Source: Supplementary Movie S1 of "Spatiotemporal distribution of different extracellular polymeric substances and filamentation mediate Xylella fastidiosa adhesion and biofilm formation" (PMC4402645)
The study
The authors use several kinds of microscopy and spectroscopy to follow Xylella fastidiosa, a Gram-negative bacterium that causes disease in citrus and other crops, from single cells on a surface to biofilm, at single-cell resolution.

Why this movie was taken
It belongs to the part on the very first stage, when individual planktonic cells meet a surface. The cells are strain 11399 carrying a plasmid for soluble GFP, so green reports the bacterial cell itself; no other marker is described for this movie. It is a wide-field epifluorescence recording, not confocal, so light from above and below the focal plane also reaches the image. The methods give a 100x oil objective, an EMCCD camera and borosilicate glass substrates in PW broth for this kind of imaging. There is a single panel, 100 frames, with no printed clock or scale bar; the frame interval, pixel size and culture age are not stated.

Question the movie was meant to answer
How is an individual bacterium positioned at the surface, and does its position, orientation or appearance change over time?

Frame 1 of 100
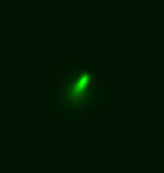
A single Xylella fastidiosa rod appears to be held at a tilt, with one pole near the focal plane and the rest of its body leading away from it. Soluble GFP should fill the cytoplasm fairly evenly, so the narrow, bright end and the opposite end, which broadens and dims into a diffuse fan, most simply report a change in depth along the cell rather than a GFP gradient. If focus is set at the glass, the sharp pole is probably the attached one, but a single frame cannot prove contact. A free pole swinging during the exposure could produce a similar fan.

From other work, this bacterium lives in plant xylem and in insect vectors and has no flagella. Short type I pili and longer type IV pili cluster at one pole; the former promote adhesion, and the latter retract to pull the cell along surfaces. Adhesins and secreted polysaccharide later strengthen attachment. None of these is labelled here.

The movie tests what follows first contact: a polar tether should let the body pivot or tip around a fixed end, attachment along the side should bring the whole rod into focus, and a loose cell should drift away. For now, the cell is solitary, with no neighbours or biofilm in view.

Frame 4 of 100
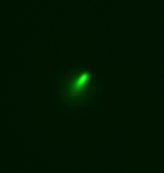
The cell is rocking about its sharply focused pole, which supports the polar tether suggested earlier. That pole barely shifts over these four frames while the body changes heading, swinging slightly one way and then back past its starting angle. A loose rod would be expected to carry both ends along as it drifted.

The reversal fits Brownian buffeting of a body on a flexible attachment better than steady flow, which would hold the cell to one heading. Pilus retraction could also tug on it, but no net pull is visible. The stretch of GFP-filled cytoplasm in focus is also somewhat shorter and brighter than at the start, with a fainter far end, so the rod has probably tipped a little more steeply away from the focal plane. A small focus change could look similar.

The swings are small and the frame interval is unknown, so their speed and the tether's stiffness cannot be judged. The cell shows no sign of lying down along its side.

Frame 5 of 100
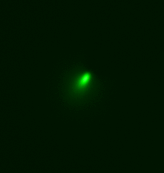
The cell is tipping further upright on its tethered pole, continuing the steepening suggested at frame 4. The in-focus stretch of cytoplasm is shorter and plumper, its brightest point has moved toward the sharp pole, and the far end has faded into a wider haze. A rod turning end-on to the viewer would look like this, with more of its GFP stacked along the line of sight near the pole and its free end farther out of focus. Real shortening of the cell within one frame is implausible.

The body has also turned slightly, which a focus change alone would not produce, although focus drift could still contribute to the shortening. The sharp pole has shifted by only a fraction of a cell width, so the attachment probably has some play, as a few flexible pili or adhesins might allow. Thermal motion remains sufficient to explain the tilt; one step cannot reveal an active pull or a lasting upright stance.

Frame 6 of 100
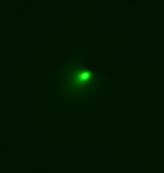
The cell is now standing nearly upright on its tethered pole and swivelling around it. GFP-filled cytoplasm that was a short rod one frame ago is now a plump oval with a brighter centre. The haze from the free end is broader and surrounds it more evenly, though still offset to one side, so the body is not quite vertical. Its heading has also turned by roughly 25 to 30 degrees while the outer edge of the sharp pole has hardly moved.

The attachment therefore permits both tipping and turning, which suggests a small, flexible polar contact rather than a broad adhesive patch. The larger turn need not mean a stronger push, because on a steep rod a small sideways displacement of the free end changes its heading a lot.

Successive steps toward upright could still be thermal wandering. In Pseudomonas, type IV pili help cells stand and move upright, but nothing here shows pili acting.

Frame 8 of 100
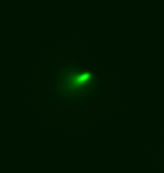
The cell reached its most upright stance at frame 7 and then tipped back down within a single frame, still held by the same pole. GFP-filled cytoplasm that looked almost round when nearly end-on is now a slender, tilted rod. Its centre has dimmed as less cytoplasm stacks along the line of sight, and the haze from the free end again streams to one side. Recovery of the rod shape rules out a lasting change in cell length.

The steepening over frames 4 to 6 now looks like one half of a wobble rather than steady progress toward standing. Rising over several steps and falling in one could suggest an active pull being released, but thermal buffeting gives such uneven excursions too, and one cycle cannot separate them. The outer edge of the pole has stayed nearly in place throughout, so the attachment probably acts as a loose hinge. The body remains tilted, with no sign of adhesion along its side.

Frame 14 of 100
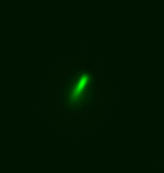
The cell has dropped toward the surface, still held at its pole, and now lies flatter than at any other point in this interval. Through frame 13 it only rocked, its heading swinging back at frame 11 and then turning the other way. In the next frame it tipped over, bringing a longer stretch of GFP-filled cytoplasm into focus. The peak dimmed as less cytoplasm stacked along the line of sight, and the free end's broad haze tightened into a tapering tail.

This is the second one-frame drop, but the reversing wobble before it shows no steady wind-up, which weakens the pull-and-release idea and favours thermal motion on a loose hinge. Pili remain possible.

The tethered pole moved less than half a cell width, and the sharpest region now lies partway along the body. The pole may therefore have shifted slightly in depth, although focus drift could contribute. The free end is still blurred, so adhesion along the side is not shown; the flatter stance would bring more of the envelope near the glass.

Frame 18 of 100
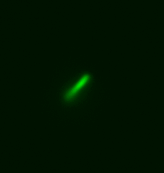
The cell nearly lies flat and then lifts again, so its side is not yet stuck to the glass. It first tipped up slightly at frame 15, then dropped at frame 16 until almost its full length of GFP-filled cytoplasm was in focus, with a defined far end. One frame later that end had lifted back into haze, and by frame 18 it had come partway down again. Such quick reversals favour a passive, thermally driven hinge over progressive settling.

The tethered pole stayed nearly in place while the body turned about 15 degrees, mostly in one direction. A random walk can do this over four frames, though weak flow or a pilus tug could too.

Lying near the focal plane does not prove that the flank touched the glass. If it did, the contact was too brief or too weak to hold. Short-range repulsion, or too few adhesin bonds along the side, could explain that, while the pole, where pili cluster in this species, keeps its grip.

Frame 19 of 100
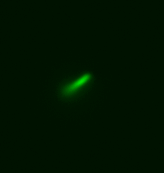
The cell sweeps sideways about its tethered pole while still leaning low, so nothing along its flank is holding it in place. In a single frame the body turns by roughly 12 degrees, nearly as much as over the previous four frames. The pole shifts by only a small fraction of a cell width, while the free end moves by about a full one. At frame 6 a steep stance could exaggerate a turn, but this long, shallow rod had to carry its far end a real distance through the medium. A second firm bond near that end should have prevented this.

The far cytoplasm has spread into a broader, dimmer fan, so the free end has probably lifted again, although swinging during the exposure could add to the blur. Thermal motion on a loose polar hinge still suffices; weak flow or a pilus tug cannot be excluded from one step.

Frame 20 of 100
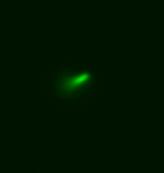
The cell is lifting its free end again on the tethered pole, so its low stance since frame 14 was an excursion rather than the start of lying down. The focused stretch of GFP-filled cytoplasm is shorter and brighter, and the far half has dissolved into a wide haze, as expected when more of the body stacks along the line of sight. This strengthens the reading at frame 19 that the free end had begun to rise. Swing during the exposure alone would not readily brighten the near end, though a focus shift could contribute.

The body also turns by roughly 10 degrees, while the pole shifts inward by less than half a cell width, within the play seen before. Coupled tipping and turning suits thermal motion on a short, flexible tether, probably pili or a few adhesins. Any attraction between flank and glass has been too weak to trap the cell so far.

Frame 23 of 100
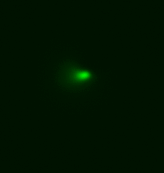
The cell has swung back up to a steep stance on the same pole, close to the one it took at frame 6, so its attachment has neither loosened nor stiffened noticeably. It steepened over successive frames as the focused stretch of GFP-filled cytoplasm shortened into a plump, bright oval and the free end spread into faint haze. That haze still lies mainly to one side, so the body is not quite vertical.

The body turned about 10 degrees one way by frame 22, then swung back by roughly 30 degrees in a single frame. Its pole moved only a fraction of a cell width. That reversal argues against steady flow, and the large turn again came when the rod was steep and its free end had little distance to travel.

This is the second gradual rise, which keeps a pilus pull possible. The quick lift at frame 17 shows that rises are not always slow, however, so thermal wandering on a loose polar hinge remains the simpler explanation.

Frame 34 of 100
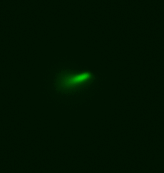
The cell keeps rocking on its polar tether, and the tether now looks biased as well as flexible. From its steep stance the rod leaned a little at frame 24, hovered there to frame 27, leaned further at frame 28, rose again over the next two frames, then tipped down gradually to frame 34. Its focused stretch of GFP-filled cytoplasm is now long and slender. The peak is dimmer partly because less cytoplasm stacks along the line of sight, but the whole-cell signal, haze included, has also fallen by over a tenth since frame 23 and to about 60% of its starting value. Tilt alone should not remove total signal, so bleaching probably contributes steadily.

The pole stays within a fraction of a cell width while the heading swings back and forth across only about 20 degrees. A perfectly free swivel reversing this often should gradually wander around the circle, yet the free end keeps returning to the same side. Two or more pili or adhesin bonds, or one angled anchor, could supply such a restoring torque. Weak flow could also bias a thermally jostled cell, so the earlier reversals excluded only flow strong enough to pin the heading. The free end is still blurred, so flank attachment remains unshown.

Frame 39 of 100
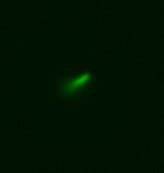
The cell has spent this interval leaning low and then swung sideways on its tethered pole, so its flank is still free even after several frames near the glass. The body held its heading within about 5 degrees from frame 35 to frame 38, then turned roughly 10 to 15 degrees in the last step alone. The pole moved only a fraction of a cell width. On so shallow a rod, the free end had to travel a real distance, as it did at frame 19.

The free end dipped and lifted around this turn, with the longest stretch of cytoplasm in focus at frame 38 and a hazier far end a frame later. A pause followed by a quick swing suits thermal motion, though a brief drag near the glass could also hold a heading for a few frames. The free end stays on the same side, consistent with a biased tether or weak flow.

Peak GFP signal is lower than at frame 34 although the cell is about as tilted. The whole-cell signal fell too, by about half as much in proportion, so bleaching explains part of the drop and the hazier focus or swing during the exposure the rest.

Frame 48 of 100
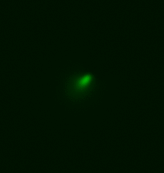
The cell has leaned low for several frames and then stood back up on its tethered pole, so its longest spell near the glass so far has ended without its flank sticking. It dropped at frame 40, when nearly its full length came into focus and its heading swung back several degrees, then turned about 20 degrees the other way in one frame. It held that new heading within a few degrees through frame 45, turned back by frame 47 and out again a frame later. The pole stayed within a fraction of a cell width.

The quiet heading during the low stance might reflect a weak, brief flank contact or drag near the surface. The far end was fairly well outlined at frames 40, 42 and 44, almost as flat as at frames 16 and 18, but hazier at frame 43, so it was not held down, and thermal motion can pause by chance. The focused cytoplasm then shortened slightly by frame 45 and strongly by frame 46 as the free end's haze spread. A pilus pull is possible, yet the rise resembles earlier reversible excursions.

GFP peaks slightly lower than at frame 39 despite the steeper stance. The whole-cell signal has fallen by a seventh since then, to about half its starting value, so bleaching is the main reason; a slightly softer outline adds a little defocus or swing.

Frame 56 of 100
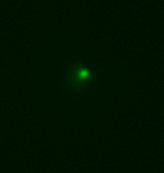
The cell has stood up on its tethered pole and stayed nearly upright, its longest steep spell so far. It turned and steepened through frame 49, was almost end-on by frame 51, leaned slightly at frame 55 and partly rose again. Its GFP-filled cytoplasm became a compact, bright spot within the free end's faint haze, which shifts around the spot but still favours the earlier side.

Repeated steepness could mean that the tether has shortened or a pilus is holding the rod up, but a thermally jostled hinge can also linger there by chance. The tethered end wandered by half to three-quarters of a cell width, mostly after frame 53, so its attachment is not obviously tighter; this could be tether play or a small slip of the anchor.

The peak brightens again although the whole-cell signal, haze included, keeps falling without a break. Stacking of cytoplasm along the line of sight therefore still sets the rise and fall of the peak from frame to frame, on top of a steady loss that bleaching best explains.

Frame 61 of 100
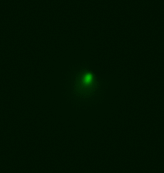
The cell stays steep on its pole but swivels widely, so its steep spell was not a locked upright stance. It first turned roughly 20 to 30 degrees one way in a single frame, paused through frame 58, then swung back through roughly 60 degrees by frame 61. The free end's haze sweeps round with the long axis of the in-focus cytoplasm. By frame 61 that cytoplasm is a slightly longer, dimmer oval, as expected if the rod is leaning over a little and stacking less GFP along the line of sight, with continued bleaching adding to the dimming.

This swing exceeds the range noted at frame 34, so any tether bias is weaker than it looked then, at least when the rod stands steeply and its free end meets little resistance to turning.

Much of the bright spot's shift comes from pivoting, but the tethered end has also moved by about half a cell width, back to where it sat around frame 51. The wander since frame 53 was therefore an excursion and a return, which fits play in a flexible or slack tether better than an anchor that slipped for good. Slight stage movement cannot be excluded without a fixed reference. The cell has not drifted free.

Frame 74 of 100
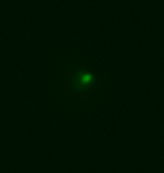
The cell has stood up again on its tethered pole, lingered near end-on and just begun to lean back over, so it still moves as a hinge rather than settling. Its GFP-filled cytoplasm rounded up through frame 63 to a compact, bright spot at frame 65. It leaned slightly at frame 67, looked round again by frame 70, and became a short, dimmer oval by frame 74. The haze of the free end is again offset to one side, and it has swung round by about 35 degrees since frame 61.

The tethered pole stayed within a fraction of a cell width, so the earlier wander was not repeated. That keeps tether play more likely than steady anchor slip or stage drift.

Apart from brief leans, the rod has been steep since about frame 49. A shortened tether or a pilus could favour that stance, but slow thermal wandering remains possible. The peak dims between frames 65 and 74 more than the whole-cell signal does, so tilt or slight defocus adds to steady bleaching, which has by now removed about 70% of the starting signal.

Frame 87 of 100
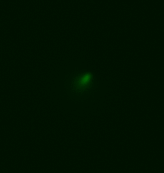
The cell has come out of its long steep spell, leaned out to a moderate tilt and then swung widely about the same tethered pole. Its GFP-filled cytoplasm stayed a short oval, lengthening slightly, through frame 78, then stretched over frames 79 to 81 into a slender rod with a tapering tail, longest at frame 80. By frame 83 the body had partly risen and turned about 30 degrees, then reversed by a similar amount by frame 85 and kept turning roughly 20 degrees further by frame 87. The tethered end stayed within a fraction of a cell width.

Because the cell can lean this far again, about as at frame 34, a permanently shortened tether, which I allowed at frame 74, now looks less likely; a temporary pilus hold or slow thermal wandering still fits. The reversal also argues against steady flow. The free end nevertheless stays on the same broad side, consistent with a weak tether bias. It remains blurred, so flank attachment is still not shown. The lower peak signal at frame 87 reflects both tilt and bleaching, since the whole-cell signal has dropped by about a quarter since frame 74. Softer outlines at frames 78 and 86 suggest brief defocus or swing during the exposure.

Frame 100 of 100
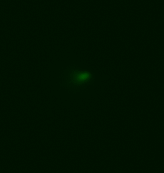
The cell ends the recording as it began, hinged at one pole and still free to tip and turn. It turned roughly 20 degrees by frame 89 and stood up by frame 91, where GFP-filled cytoplasm became compact and somewhat brighter. It then leaned a little and turned back past its earlier heading by frame 96, before swinging about 40 degrees the other way to a longer, dimmer oval at frame 100. The tethered end stayed within a fraction of a cell width and the free end kept to the same broad side.

At frame 98 the cell is almost as compact as at frame 93 yet dimmer; bleaching accounts for about half of that drop and slight defocus or exposure blur for the rest. Over the whole movie the total GFP signal, haze included, falls smoothly to under a fifth of its starting value whatever the cell's stance, as bleaching under steady illumination would produce.

Low stances lasted a few frames at most, so no lasting flank attachment is shown. Polar pili, a few adhesins or secreted polymer probably form the loose, weakly biased tether, with thermal motion driving the rod. Such mobility would repeatedly bring the flank near the glass, but progression to firmer attachment lies outside this recording.

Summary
A single *Xylella fastidiosa* rod behaves as if hinged to the surface at one pole, with the rest of its body free to tip and swivel. The polar end stays near one place, rarely straying more than half a cell width from its usual position, through all 100 frames. The cell starts tilted, stands steeply by frames 6–7, drops by frame 8 and leans low around frames 14–19, almost flat at frames 16 and 18. It is steep again at frame 23, leans out gradually and stays low at about frames 34–45, almost flat again at frame 40, then is mostly steep from about frame 49 to 76, often nearly end-on. It leans out at frames 79–81, rises by frame 91 and ends tilted at frame 100.

Thermal motion on a flexible tether probably drives these reversals: successive turns show no memory of the previous one. From other work, this species moves by retractile type IV pili and attaches with short type I pili, adhesins and exopolysaccharide [PMC7699976, PMC8698212], and it attaches in a polar configuration in insect vectors [PMC3779164]. Pili, a few adhesins or secreted polymer at the pole are all possible tethers, but none is labelled. Such a hinge would repeatedly bring the flank near the glass, yet no low stance lasted. Real times are unknown.

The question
The movie answers this partly. Position and orientation are fairly clear: the cell is held by one pole, its position hardly changes, and its tilt and heading change repeatedly (tilted at frames 1 and 8, almost flat at 16 and 40, steep at 23, nearly end-on at 56 and 65, tilted again at 100).

Its apparent length and its peak brightness from frame to frame follow tilt. Underneath, the whole-cell GFP signal, haze included, falls smoothly to about half by frame 47 and under a fifth by frame 100, whatever the stance. Cells held in place in the same study's cluster recording fade in a similar way, so bleaching is the likely main cause, not a change in the cell. Occasional defocus or exposure blur adds to it.

Glass contact, tilt angle and the tether's identity are not shown directly.

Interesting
First, the free end keeps to one sector of roughly 80 degrees despite wide swings. Its heading wanders like a random walk for the first several frames of any stretch, but the spread then nearly stops growing, as a weak restoring torque would cause. Several bonds or one angled anchor could restrain turning, or weak flow could bias it. I am moderately sure of the bias and unsure of its cause. Tracking many cells in sealed and flow-reversed chambers would separate these.

Second, the cell stays mostly steep from about frame 49 to 76, then leans out again. A temporary pilus hold is possible, but chance lingering is equally plausible. Faster three-dimensional tracking of wild type, *pilB* mutants, which should lack type IV pili, and retraction-deficient *pilT* mutants would test it. During this spell the pole wandered and came back by frame 60, which suits a flexible tether better than a slipping anchor.

Third, the flank approaches the focal plane repeatedly without sticking, even over about six low frames at 40–45. It may carry few adhesins or be repelled from the glass, whereas the pole grips. I am fairly sure no lasting attachment formed, but less sure that contact occurred. Interference reflection or TIRF could show contact, labelling adhesins and secreted polysaccharide could map the envelope, and varying ionic strength could test repulsion.

